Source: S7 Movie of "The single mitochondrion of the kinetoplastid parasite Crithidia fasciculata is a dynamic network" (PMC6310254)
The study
Each C. fasciculata cell has a single mitochondrion, which has to be duplicated and shared out when the cell divides. The authors image it in fixed and live cells, in the swimming form (nectomonad) and the adherent, non-motile form (haptomonad), through the cell cycle.

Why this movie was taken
It is part of the live imaging of cell division. It shows one rosette of haptomonads grown on a coated glass-bottom dish at 27°C, with no drug treatment described. Green is mitoGFP, a GFP targeted to the mitochondrial matrix; it is expressed from a plasmid, so brightness differs between cells. There is no marker for DNA, plasma membrane or flagellum. Single panel; each frame is a maximum projection of a deconvolved confocal Z-stack with the top and bottom slices removed, so some of each cell is not shown. 166 frames; no clock is printed and the frame interval is not stated for this movie. Scale bar 2 µm.

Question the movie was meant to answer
What does the mitochondrion look like over time in these cells, and how does any change in it relate to division of the cell?

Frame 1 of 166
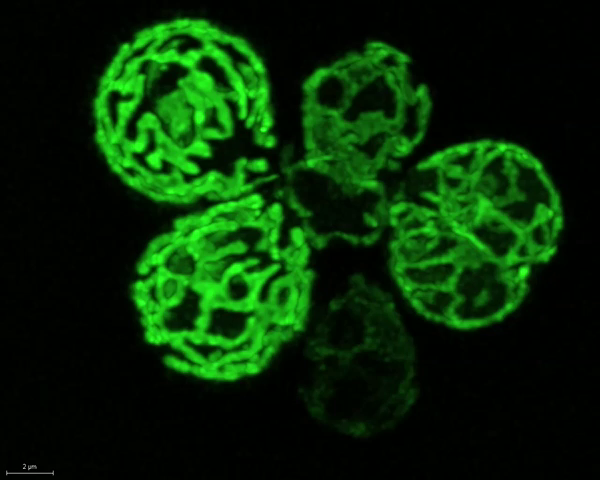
Each *Crithidia* cell runs its energy metabolism through a single mitochondrion, which lies mostly under the cell cortex and carries its genome as one kinetoplast, known from other work to be tethered to the flagellar base. The cell cannot share out a population of small mitochondria at division. It must enlarge this one organelle, segregate the duplicated kinetoplast and split the network between its daughters. These haptomonads adhere through shortened flagella and divide in place, forming rosettes, so the network can be followed through division. The movie can test whether it stays a fixed scaffold or is remodelled, and when.

At the start, mitoGFP fills branched, looping networks. The two brightest cells have thick tubules, some joined into closed rings and others apparently ending blindly, though trimmed slices could make continuous tubules look broken. The rounded cell has tubules curving around its periphery, consistent with a cortical network. The dark gaps are matrix-free regions, probably including nuclei and vacuoles, which cannot be identified without markers. The cell on the far side of the rosette has finer tubules and an indented, two-lobed outline: it may be dividing, or be two daughters still pressed together. Dimness in other cells probably reflects plasmid expression rather than less mitochondrion.

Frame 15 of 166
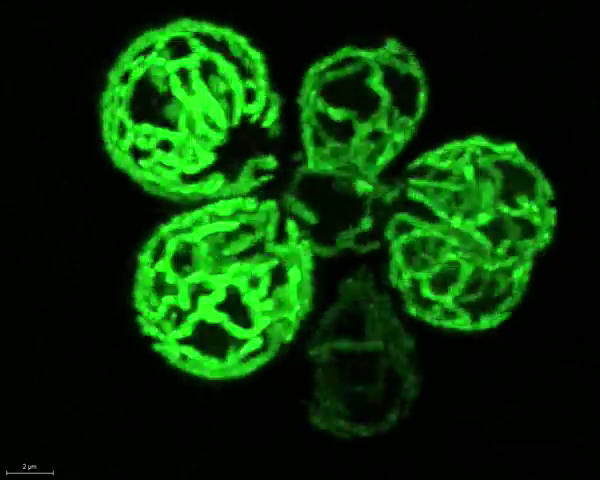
The mitochondrion is being remodelled continuously, not held as a fixed scaffold, and this includes cells with no sign of a cleavage furrow. In the lower of the two brightest cells, meshes open, close and change shape between sampled frames while the cell outline barely alters. Branch movement, fusion and fission could all contribute, but tubules leaving the retained slices can mimic breaks. Tubules along the cell edge and those bordering the matrix-poor region facing the rosette centre persist better, so cortical or anterior attachments probably constrain part of the network.

In the two-lobed cell, a narrow matrix-free cleft now enters from the rosette-facing end, with tubules lining both sides. This favours a dividing pair, and kinetoplastid cytokinesis is known to start at the flagellar end, but whether the mitochondrial matrix is still continuous between the lobes cannot be resolved. The shared brightening of all cells at the end is probably an imaging or display change, not mitochondrial growth.

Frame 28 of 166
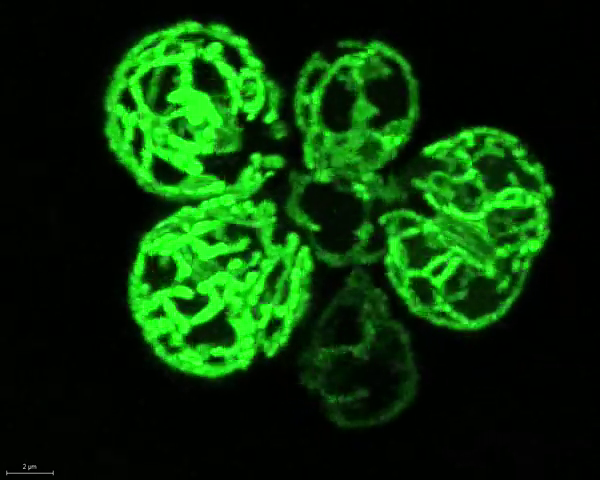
Mitochondrial remodelling continues across the rosette at similar intensity in the dividing pair and in cells without a clear furrow, so it is not confined to cytokinesis. In the uppermost cell, a tubule comes to cross the large matrix-free region, which probably holds a nucleus or vacuole, while the straight cross-strand in the dimmest cell is replaced by curved branches. The brightest cell keeps its blunt tubules around the rosette-facing gap as its inner network reorganises, supporting local anchoring, perhaps near the flagellar pocket.

In the two-lobed cell, the rosette-facing cleft is wider and tubules align along the interface, consistent with cytokinesis proceeding from the flagellar end. Faint strands still lie between the lobes; they could be matrix bridges or overlapping tubules, so mitochondrial separation is unproven. The lower bright cell now has a slit flanked by parallel tubules, possibly an early furrow but equally another transient mesh. The thicker, sheet-like matrix late on may partly reflect the brighter display.

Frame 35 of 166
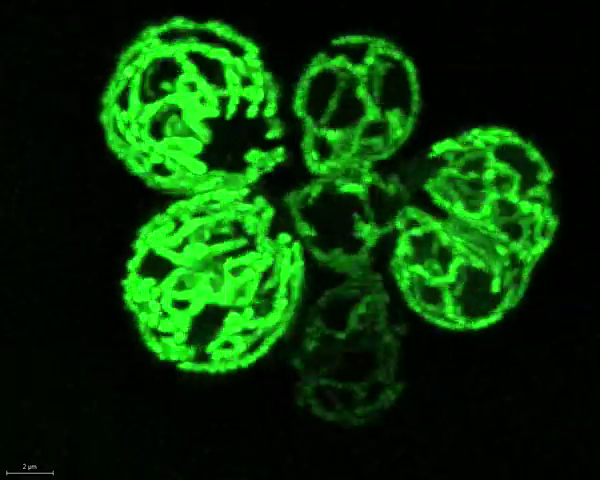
The mitochondrion keeps rearranging faster than the division furrow advances. In the brightest cell, the broad central patch of matrix gives way over several frames to bars and loops. That could be a sheet opening into tubules or stacked tubules spreading apart, since the projection flattens depth. The blunt tubules bordering its rosette-facing gap hold their places far better, strengthening the case for local anchoring. In the uppermost cell, a short hooked branch is followed by a thin oblique strand across one matrix-free region. This probably reflects tubule extension or sliding, though a fusion at its far end is not resolved.

In the two-lobed cell, the rosette-facing cleft reaches about 0.4 µm farther in, as expected if cytokinesis is moving slowly inward from the flagellar end. Faint strands still fill the interface beyond its tip, so the matrix may well be continuous there. In the lower bright cell, the slit has narrowed between long parallel edge tubules although the rosette-facing notch persists, so the early-furrow reading is weaker. The dimmest cell's outline changes back and forth, more consistent with rocking than with growth or division.

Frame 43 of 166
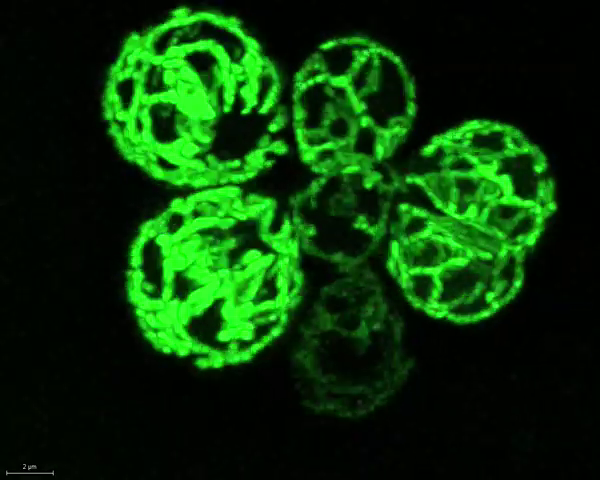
The mitochondrion keeps changing its internal connections while its outer tubules hold the cell's contour. In the uppermost cell, the oblique strand across the large matrix-free region gives way to several curved branches, and by the end a small closed loop lies there beside a branched junction. Tubule sliding and fusion could build such a loop, though a strand rising into the retained slices would look similar. In the brightest cell, the thick bars beside the rosette-facing gap are lost as the central matrix gathers into a broad patch, so the sheet-like form is probably reversible. The finger-like tubules along that gap persist, as local anchoring would predict.

The lower bright cell loses its long slit but keeps the notch, now lined by a hooked tubule, which further weakens the early-furrow reading. In the two-lobed cell the rosette-facing cleft remains open, but faint parallel strands still run along the interface, so mitochondrial separation remains unproven while remodelling continues in both lobes.

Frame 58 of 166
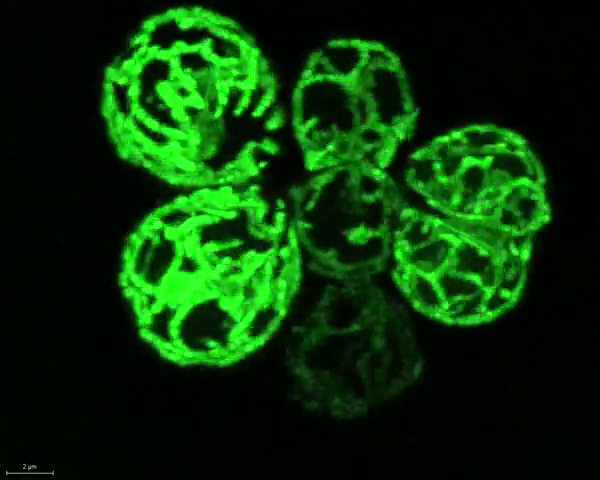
The mitochondrion keeps switching between sheet-like and tubular forms while its cortical tubules and anterior-side fingers stay in place. In the lower bright cell, inner branches gather into a broad central patch, and the irregular matrix-free region beside it becomes rounder and ringed by a continuous-looking tubule. That region opened toward the cell edge a few frames earlier, so tubules may have bent and joined around a vacuole or nucleus, although movement in depth could also close the ring. The notch and its hooked tubule persist without deepening. The brightest cell shows the opposite change: its central patch first opens a hole, then breaks into short bars, supporting reversibility.

In the uppermost cell, the small loop is soon lost, leaving the central strand that was already there between two large matrix-free regions. They could be two nuclei, but no furrow accompanies them. In the two-lobed cell, tubules outline the cleft more smoothly, yet diffuse matrix signal remains between the lobes farther from the rosette, so a bridge or overlap is still possible.

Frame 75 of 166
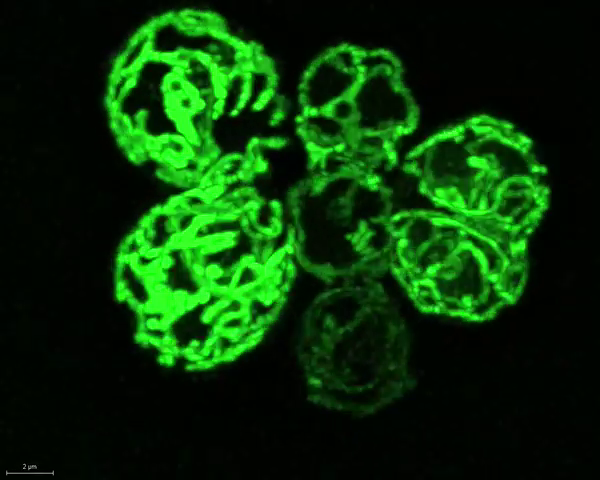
The mitochondrion is again redistributing its matrix within each cell, while division advances only slightly. In the lower bright cell, the ring around the rounded matrix-free region soon opens, so it was not a stable boundary. The broad central patch persists for most of the interval, then gives way within a few frames to short, knobbly tubules and loops, while the hook beside the notch stays. Sheet opening and tubule branching could explain this. The other cells change no faster than usual at that moment, so this looks like remodelling in one cell rather than a jump in the recording, although a local shift in depth remains possible.

The brightest cell does the reverse, gathering its bars into a compact, perforated body while its anterior-side fingers persist. In the uppermost cell, the strand becomes a branched mesh with a small ring at its junction; the late dent in its outline is not evidence of a furrow.

In the two-lobed cell, one lobe exchanges polygonal meshes for long arcs. Tubules still line the cleft, which lengthens by only about 0.2 µm, and a spindle of diffuse matrix signal remains between the lobes beyond its tip, so separation is still unproven.

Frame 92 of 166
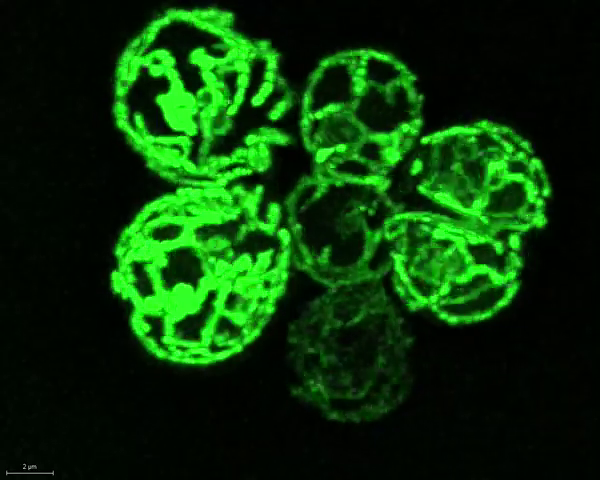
The mitochondrion keeps exchanging compact and branched forms while its edge tubules hold their places. In the brightest cell, the perforated central body closes its holes early and stays an elongated mass, then ends as a thicker lump with a looped arm. Tubules fusing into a sheet could do this, as could stacking in depth, and its signal is mostly at the display's limit, so fine gaps inside it could be hidden. Its anterior-side fingers persist throughout. In the lower bright cell, a mesh of small loops forms, then becomes knobbly branches, and a large rounded matrix-free region opens late. The hook by the notch straightens into a blunt finger, so even this anchored-looking tubule can bend while its position is kept.

The uppermost cell loses its junction ring and regains a round outline, confirming that the earlier dent was not a furrow.

The two-lobed cell is slowly dividing its network: the cleft reaches about 0.3 µm deeper, and the stretch still holding matrix signal between the lobes shrinks to roughly 1.3 µm. The edge tubules at the outer end no longer run so continuously from one lobe to the other. The remaining signal could still be a bridge, so separation is unproven.

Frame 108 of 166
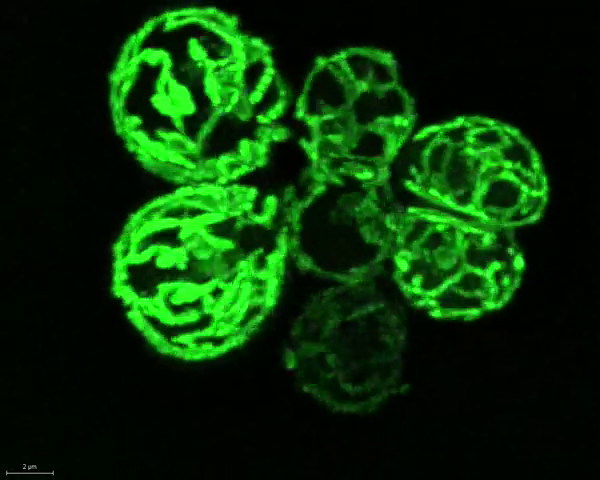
The dividing pair is now joined mainly near its outer end, as the cleft extends and the matrix-bearing stretch of the interface shrinks to about 1 µm. In the last frames a thin strand runs from one lobe's rim to a bright knob ending the other's edge tubule. It could be the last matrix bridge, although two tubules overlapping in depth would look the same. Straight tubules line the cleft while each lobe remodels separately, one gaining a ring and the other a branched mesh.

In the lower bright cell, the ring around the rounded matrix-free region gives way first to a detached-looking knob, then to a thick arm. Later, long, nearly parallel tubules replace the meshes of the half farther from its bright neighbour. Two networks then flank a matrix-poor band running inward from the rosette-facing notch. This revives the early-furrow idea, but diffuse matrix still lies within the band and the outer contour is not indented, so another transient rearrangement is equally possible.

The brightest cell keeps its central lump and looped arm, while its anterior-side fingers are partly replaced late by curved tubules, so my anchoring reading was too strong: they persist long but are not fixed.

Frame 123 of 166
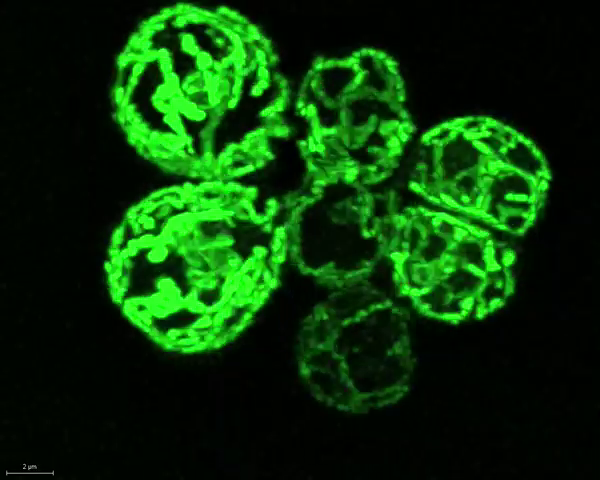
The dividing pair loses its last clear link. The thin strand at the outer end lasts one more frame, fades, and is gone about three frames into the interval, leaving a short stub and the bright knob on one lobe's edge. A fainter wisp near the cleft tip disappears close to the end. The matrix-free cleft can then be followed almost to the outer end, where the contour is notched and one lobe's edge tubules project past the other's. This fits cytokinesis nearing completion from the flagellar end, with the mitochondrion parting last at the opposite end, but a bridge in the removed slices cannot be excluded. Each lobe keeps remodelling: one trades its ring for short crossbars, the other forms and loses a small loop.

In the lower bright cell, the parallel tubules soon merge into a thick body, perhaps by fusion or by stacking in depth. Fine strands still cross the centre, between a rosette-facing opening and a growing matrix-poor region opposite. The two-network sorting I described has therefore not become a clean split, and no furrow deepens, although the notch persists.

The brightest cell's lump briefly becomes parallel rods before thickening again, so these forms interconvert without division. The uppermost cell's dented outline resembles its earlier, reversible dent.

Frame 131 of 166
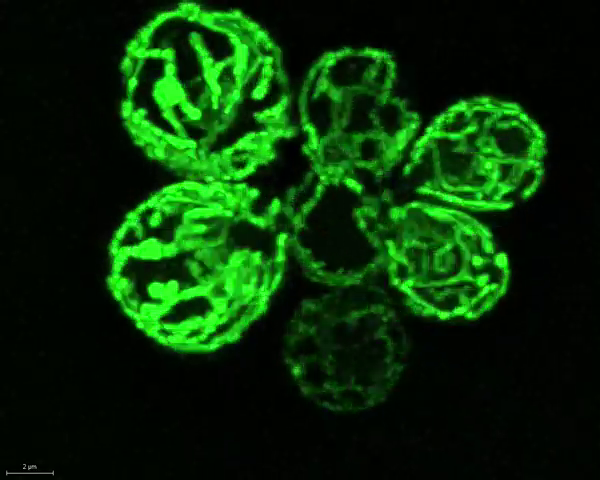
The dividing pair now behaves as two nearly separate cells, each with its own mitochondrial network. Their outer ends part between two successive frames, turning the thin cleft into an open wedge, and each network is left with a gap in its rim beside the wedge. An opening this quick suggests a last tether giving way or a lobe pivoting, rather than the slow cleft advance continuing. I see no matrix strand across the wedge, so mitochondrial separation is now the likelier reading. The lobes still lie close at the rosette-facing end, perhaps because both remain attached there, and a bridge in the removed slices remains possible. Remodelling does not stop: one lobe forms a small ring that lasts several frames, while the other replaces short crossbars with arcs and then a nested mesh.

In the lower bright cell, the rosette-facing opening and the opposite matrix-poor region remain separated by diffuse matrix and fine strands, so it shows no completed split.

The uppermost cell's outer flank becomes stepped over the last few frames. This could be a furrow, but the earlier reversible dents favour a shape change.

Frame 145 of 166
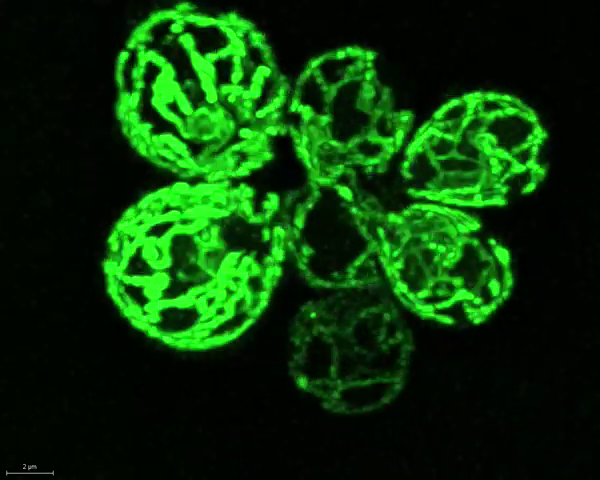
The dividing pair keeps its two mitochondrial networks apart, so separation is now better supported. The wedge between the outer ends stays open, a dark cleft runs along the interface to the rosette-facing end, and no matrix strand visibly crosses it. Both networks still have broken rims beside the wedge. Each remodels on its own: one lobe forms a loop and then broad polygonal meshes, while the other has a small central ring that gives way to branches. Remodelling therefore continues after apparent separation, though a bridge in the removed slices is still possible.

In the lower bright cell, the large matrix-poor region opposite the rosette is subdivided. A thick arm bends into a hook, then knobs and loops surround smaller gaps. This argues against my two-network sorting reading and the early furrow.

The uppermost cell's dent eases slightly, then deepens until its flank lies roughly 1 µm inside its former outline. Cleavage is possible, but only one flank is affected and edge tubules withdrawing from the cortex or leaving the retained slices would look the same. The brightest cell keeps its lump and arm, but a ring-like patch appears abruptly at the end where a strand reached the edge, through tubule rearrangement or a shift in depth.

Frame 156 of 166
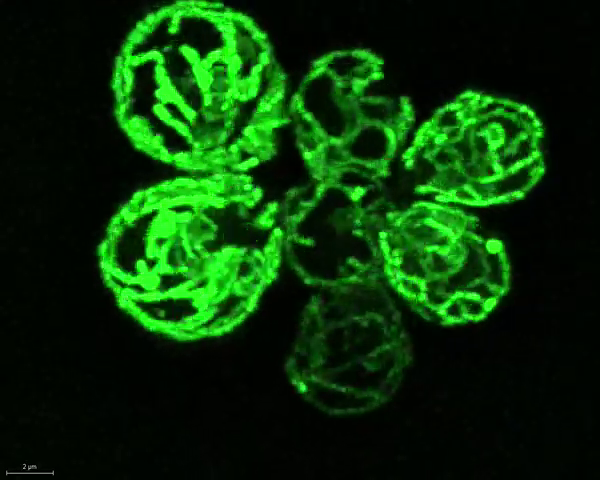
The separated daughters are repairing their mitochondrial rims. In one, the edge tubules beside the wedge rejoin, so a continuous tubule again follows its contour early in the interval; the other's rim still has a gap next to its bright edge knob. Tubules could be growing or sliding together and fusing, though movement into the retained slices would look similar. The outer wedge stays open with no visible matrix bridge, but the daughters press together near the rosette, where their tubules are no longer separated by a dark line, so continuity cannot be judged there. Both networks go on remodelling: one turns polygonal meshes into arcs around a small ring that recurs in many frames, while the other gains nested arcs.

The uppermost cell's deep flank notch persists, with an edge tubule projecting past it and a ring enclosing a rounded matrix-free region nearby. This makes a furrow somewhat more plausible than I allowed, but retracting edge tubules would look the same without a membrane marker.

In the lower bright cell, a hooked branch forms and is lost as central matrix gathers into a thick body beside the rosette-facing opening; matrix still joins both sides, so no split is evident. The brightest cell's ring-like patch vanishes almost at once. In the dim central cell, an oblique strand gives way to short stubs, consistent with breakage or movement in depth.

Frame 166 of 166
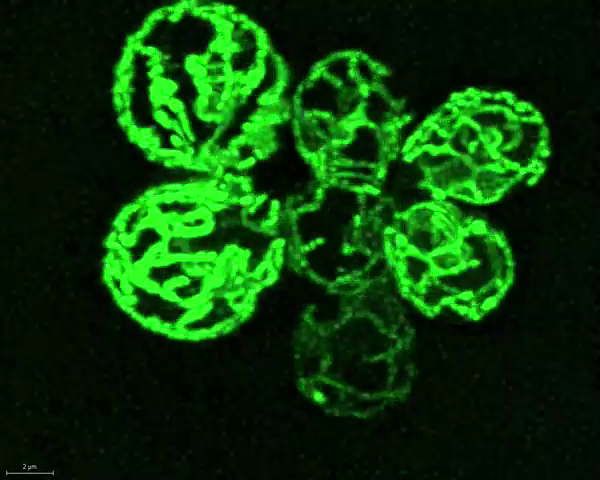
The mitochondrion remodels to the end, in the separated pair and in cells showing no division. The second daughter also closes its rim: near mid-interval the tubule bearing the bright knob curves round to meet the tubules on the sister-facing side, so both networks again follow their cells' contours. The wedge stays open without a visible bridge, but the daughters touch near the rosette and their tubules overlap there. One network loses its small ring and later forms a curl, while the other rearranges its arcs. In *Trypanosoma brucei* a dynamin-like protein is the only identified mitochondrial fission factor [PMC5421789]; here, ongoing fusion and fission probably mix one organelle's matrix, with final separation added at cytokinesis.

The uppermost cell's notch shallows within a few frames as edge tubules again follow the flank, so I overstated the furrow. Its ring opens into branches, and a stack of parallel tubules at its rosette-facing end becomes distinct and lasts to the end.

In the lower bright cell, the thick body breaks up and ends as elongated loops beside a long matrix-poor opening, but tubules still join both sides. The brightest cell's fork closes into a narrow, persistent loop. The beaded texture of the last frame coincides with raised background noise, so it is not good evidence of fragmentation.

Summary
Each *Crithidia* cell has one mitochondrion, so division requires splitting a continuous network. mitoGFP shows this network being remodelled from frame 1 to 166 (frame interval unknown): meshes open and close, loops form and vanish, and compact bodies alternate with tubules. Tubule sliding, fusion and fission probably all contribute, but movement in depth can mimic each. Peripheral tubules generally hold the cell contour while inner branches change more.

One two-lobed cell appears to finish dividing. A cleft enters from its rosette-facing end by frame 15 and lengthens slowly, by about 1.3 µm between the first 30 frames and frame 105, while the matrix-bearing stretch beyond it shrinks from about 2.6 to 1 µm. The last clear link, a thin strand at the outer end, is present at frames 107–109 and gone by 111. A wisp near the cleft tip fades by about 123, and the outer ends open into a wedge between frames 126 and 127. Each daughter's network is left with a broken rim beside the wedge; one rim closes by about frame 149 and the other by about 161. No bridge crosses the wedge through 166, but from about frame 146 the daughters press together near the rosette and continuity there cannot be judged. Other cells remodel without completing division: the lower bright cell's possible two-network sorting (frame 108) did not become a split, and the uppermost cell's flank notch, deep from about frame 141, shallowed after 157.

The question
The movie answers partly. It clearly shows a dynamic branched network whose shape changes do not require division: cells that never divide remodel throughout (compare frames 1, 35, 92 and 166), and the dividing pair remodels before and after apparent separation, with no burst of frame-to-frame change when it parts. Division adds a spatial change: tubules line an advancing cleft, the network parts last at the end opposite the rosette, and its broken rims then reseal.

It cannot show exactly when the mitochondrion splits or whether this precedes membrane closure. It has one apparent division already under way, no membrane or DNA marker, no stated interval and missing slices. In the study's companion haptomonad movie, which has a clock, furrowing starts at 1:20 and the halves look distinct by about 24 min, suggesting a slow process, but that time cannot be transferred to these frames.

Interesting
1. The rims of both daughter networks stay open beside the wedge long after separation, then close (frames 127–161). This could be fusion or tubule sliding that restores a cortical network at the division scar. I am fairly sure of the closing, less sure of its cause; full-depth imaging with a membrane marker, or dynamin-like protein and fusion-factor knockdown, would test it.

2. The brightest cell's matrix forms a compact central body (frames 75–92), with rods and thick bodies interconverting later. This could be reversible sheet formation or tubule stacking, and display clipping hides its interior. I am moderately sure of the change, not its cause. Full-depth super-resolution imaging or electron tomography could distinguish them, and milder mitoGFP expression would test for an overexpression effect.

3. The dividing lobes have similar mitoGFP brightness while neighbours differ strongly. This fits two daughters inheriting one mixed matrix, with expression diverging later or cells joining from elsewhere. I am fairly sure of the pattern, but unsure of its cause. Photoactivating matrix GFP in one lobe would test continuity and time its loss; lineage imaging with plasmid counts would test the divergence.

